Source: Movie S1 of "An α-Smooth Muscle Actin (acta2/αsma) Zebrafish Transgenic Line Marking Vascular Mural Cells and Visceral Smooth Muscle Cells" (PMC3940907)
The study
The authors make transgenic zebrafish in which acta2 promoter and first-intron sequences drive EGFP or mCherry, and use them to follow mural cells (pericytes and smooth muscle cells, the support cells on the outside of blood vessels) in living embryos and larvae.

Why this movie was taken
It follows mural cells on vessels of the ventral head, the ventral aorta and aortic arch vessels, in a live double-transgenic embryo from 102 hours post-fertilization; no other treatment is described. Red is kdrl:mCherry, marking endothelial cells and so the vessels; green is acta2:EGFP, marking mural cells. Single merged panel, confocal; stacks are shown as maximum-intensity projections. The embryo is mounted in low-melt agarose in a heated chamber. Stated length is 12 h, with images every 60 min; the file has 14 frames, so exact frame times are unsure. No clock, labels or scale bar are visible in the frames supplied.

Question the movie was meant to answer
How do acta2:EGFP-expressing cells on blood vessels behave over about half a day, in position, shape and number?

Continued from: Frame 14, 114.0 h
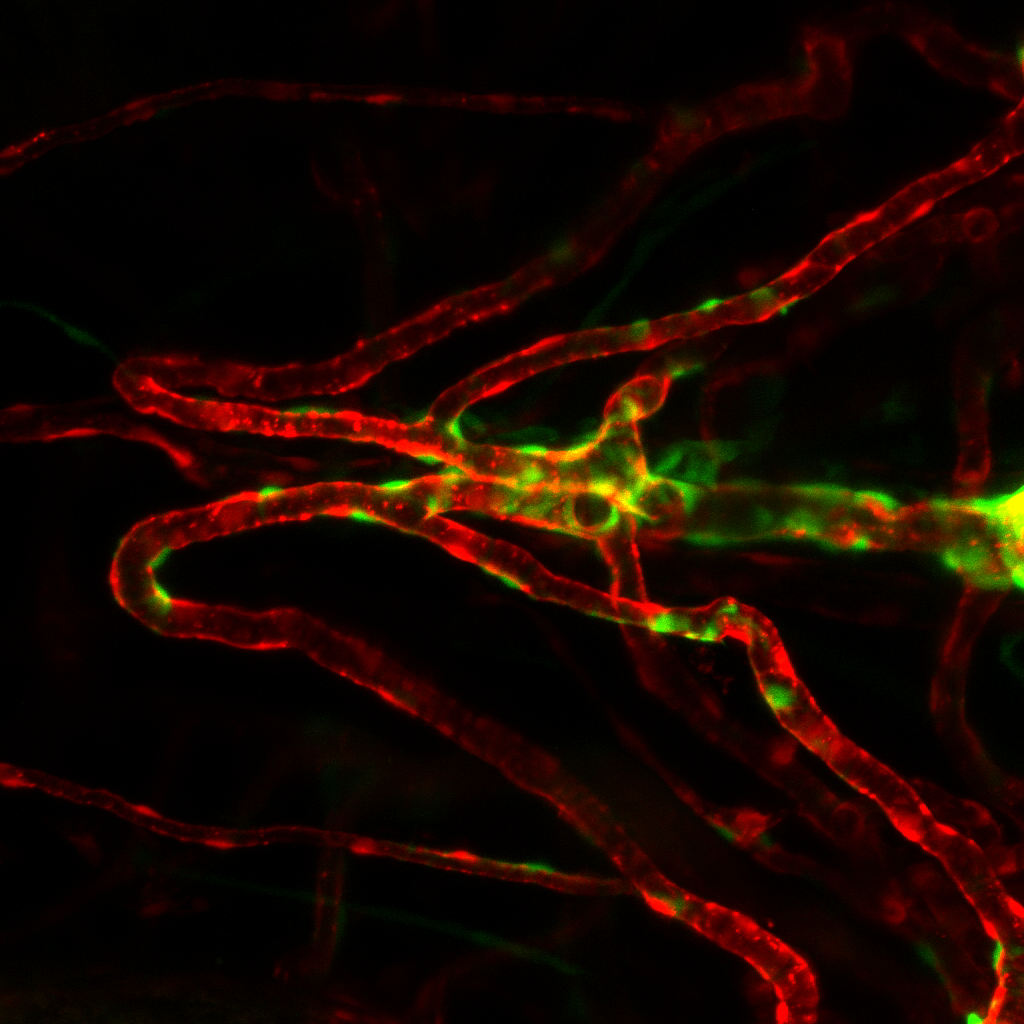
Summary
The ventral aorta distributes blood from the heart to the arch arteries through endothelial tubes (kdrl:mCherry), supported outside by mural cells (acta2:EGFP). At 102.0 h coverage is already graded: nearly continuous on the aorta, clustered at branch points, single cells farther out and little or none on long stretches. The pattern is similar at 114.0 h, with two local changes. Between 102.0 and 104.8 h, one EGFP-positive body slides from the mouth of a thin vessel onto its parent artery and stays there. From 111.2 h, a bright EGFP spot forms on the crest of an arch bend.

The arteries also shift. The hairpins move forward while the heart end of the aorta moves little, so the projected distance between them grows by about 9%. About half the hairpins' advance falls before 104.8 h and four-fifths before 108.5 h, then it slows to a creep. Jaw relaxation or settling of the mounted embryo therefore explains it at least as well as growth.

Off the vessels, a rounded kdrl:mCherry-positive body fragments by 103.8 h and is gone by 104.8 h. A different, grainy one moves about near the arch bend until 108.5 h, then stays put and fades to specks by 114.0 h.

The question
The movie answers partly. Position: most mural cells stay attached and keep their order, shown by the hairpin's inner-curve pair and the proximal arch cells; the exception is the junction cell, which moves by about one cell-body length in three hours (102.0 to 104.8 h). Shape: the thin vessel's elongated cell is shorter and thicker by 102.9 h, the forward hairpin cell becomes longer and dimmer, and EGFP is redistributed at the arch bend. Number: no division or loss is clear, but the crest spot (from 111.2 h) could be a newly bright cell or a redistributed one. Around the aorta, crowding and projection prevent counting. Hourly images could miss brief process movements, and one embryo cannot establish a general rate.

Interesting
1. The junction cell moves from side branch to parent artery (102.0 versus 104.8 h) while its neighbour stays put. In the zebrafish hindbrain, mural cells migrate along connecting vessels onto new branches (PMC8537713); this one goes the other way. Confidence is moderate, since it dims as it moves and might already have straddled the junction. Image with a mural nuclear marker every few minutes.

2. The crest of the arch bend becomes more than twice as bright in EGFP between 110.3 and 113.1 h, while cells beside it hold steady. Pulsatile flow promotes smooth muscle differentiation on zebrafish brain arteries (PMC11236418), so local flow at a bend might raise acta2 expression. Confidence is good for the brightening, low for its cause. Photoconvert neighbouring cells to test arrival against new expression, then slow the heart.

3. The grainy mCherry-positive body travels farther than the tissue shift before 108.5 h and disperses by 114.0 h. It may be a phagocyte carrying endothelial debris, as microglia do in the larval brain (PMC6031709). Confidence is moderate for a motile cell, low for its identity. Add a macrophage reporter and a cell-death marker.

